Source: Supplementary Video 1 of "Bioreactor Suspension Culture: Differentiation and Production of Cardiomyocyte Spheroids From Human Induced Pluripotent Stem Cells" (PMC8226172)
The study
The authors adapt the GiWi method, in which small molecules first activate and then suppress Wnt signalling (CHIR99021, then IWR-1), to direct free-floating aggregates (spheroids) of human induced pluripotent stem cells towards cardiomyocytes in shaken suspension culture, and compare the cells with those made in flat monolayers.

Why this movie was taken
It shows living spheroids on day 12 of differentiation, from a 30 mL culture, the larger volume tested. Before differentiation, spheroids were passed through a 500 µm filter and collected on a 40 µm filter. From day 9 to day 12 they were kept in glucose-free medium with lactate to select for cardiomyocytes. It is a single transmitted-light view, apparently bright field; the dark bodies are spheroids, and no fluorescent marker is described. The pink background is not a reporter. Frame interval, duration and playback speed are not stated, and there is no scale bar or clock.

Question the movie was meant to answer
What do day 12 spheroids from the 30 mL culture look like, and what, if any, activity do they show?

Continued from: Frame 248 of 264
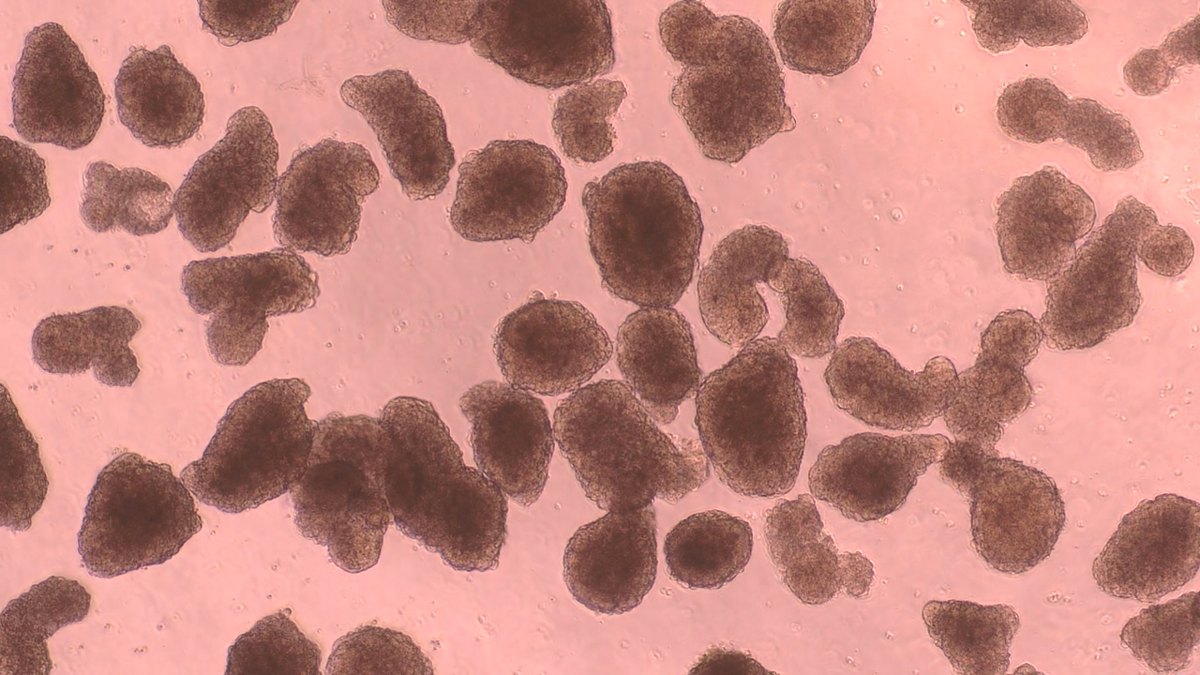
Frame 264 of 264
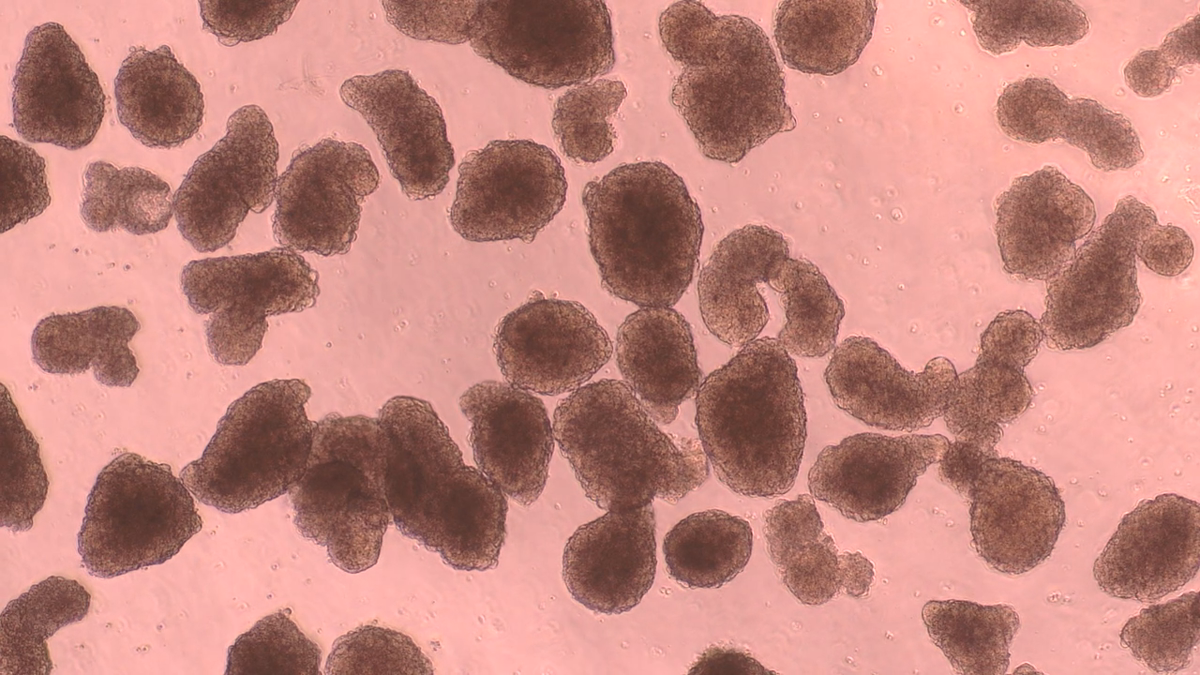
The thin-walled spheroid relaxes, and the clustered spheroid makes its sixth filmed beat near frame 259, with the overlapping lobe, elongated neighbour and adjoining spheroid again together. The pale two-lobed body and the small three-lobed spheroid also contract, near frames 253 and 263. The spheroid touching the thin-walled one beats near 260, well out of step with it.

Overall, these day 12 spheroids are intact, varied in size, often lobed or joined, and nearly all are beating rhythmically with small movements. Their cycles range from about 28 to 144 frames, mostly 40 to 66, and hold steady within each body. Some joined or touching bodies share a rhythm, while others in contact keep separate ones, so there is no population-wide pacemaker. Widespread beating shows working cardiomyocytes in most spheroids, but how many of their cells are cardiomyocytes remains unknown.

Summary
Each spheroid is a tissue derived from pluripotent stem cells steered towards the cardiac lineage. In cardiomyocytes made this way, coupled calcium and membrane clocks drive spontaneous firing (PMC13466060). Calcium release makes sarcomeres shorten, gap junctions can spread excitation, and calcium reuptake allows relaxation.

Throughout frames 1–264, nearly all the spheroids beat rhythmically, but with small movements: margins shift by only about 1–2% of a body's width, often as a slight rocking. A deflection develops in about 2–8 frames and relaxes more slowly, typically over 20 frames or more. Cycle lengths range from about 28 to 144 frames, mostly 40 to 66, and stay steady within each body. The thin-walled spheroid beats every 40 frames, the T-shaped one every 49, the round one above the thin-walled body every 60 and the broad oval one every 66. Outlines and necks otherwise persist. Fusion and growth are too slow to follow here.

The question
The movie answers both parts. Day 12 spheroids from the 30 mL culture are compact and intact, vary widely in size and shape, and many are lobed or joined, as frame 1 shows. They are also active. Repeated beats are clear in the thin-walled spheroid (starting near frames 4, 45, 85, 124, 163, 203 and 243), the clustered spheroid (16, 66, 113, 162, 210 and 259), the triangular spheroid (27, 92, 155 and 220) and most others. Differing start times and cycle lengths exclude a shared focus or stage effect. The population has no common rhythm. The unstated frame interval prevents a true beat rate, though 40–66 frames would be about 27–45 beats per minute at 30 frames per second. Beating shows working cardiomyocytes, not their proportion or purity.

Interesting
First, each spheroid keeps its own steady interval, yet intervals differ about fivefold across the field. Separate pacemakers with different ion currents, calcium handling, size or cell mix could explain this. My confidence is high for the different rhythms, low for their cause. Calcium imaging of single isolated spheroids at known frame rate and temperature, followed by staining for HCN4 and cardiac troponin T, would test it.

Second, contact does not predict a common rhythm. The T-shaped body's bar and leg, the clustered lobe with its elongated neighbour, and the central touching pair beat together. In contrast, the thin-walled spheroid and its neighbour differ (40 and 52 frames). In the chain, the bud falls from four to twelve frames behind the upper lobe, and the horseshoe's right arm does not follow its left. In another system, fused cardiac spheroids formed an electrical syncytium within 7 hours (PMC5929561), so unsynchronised contacts here may be recent, non-fused or blocked by other cells. Shared timing could also be mechanical pull. My confidence is high for the timing, moderate for coupling. Voltage imaging across contacts with a gap-junction blocker, and connexin 43 staining, would test it.

Third, the beats barely change outline area and many bodies mainly rock. Tissue that conserves volume, with cardiomyocytes pulling unevenly on one side, would move this way, although motion out of the focal plane could look similar. My confidence is moderate. Volumetric imaging of beating spheroids, then sections stained for sarcomeric α-actinin, would show whether contractile cells are lopsided.

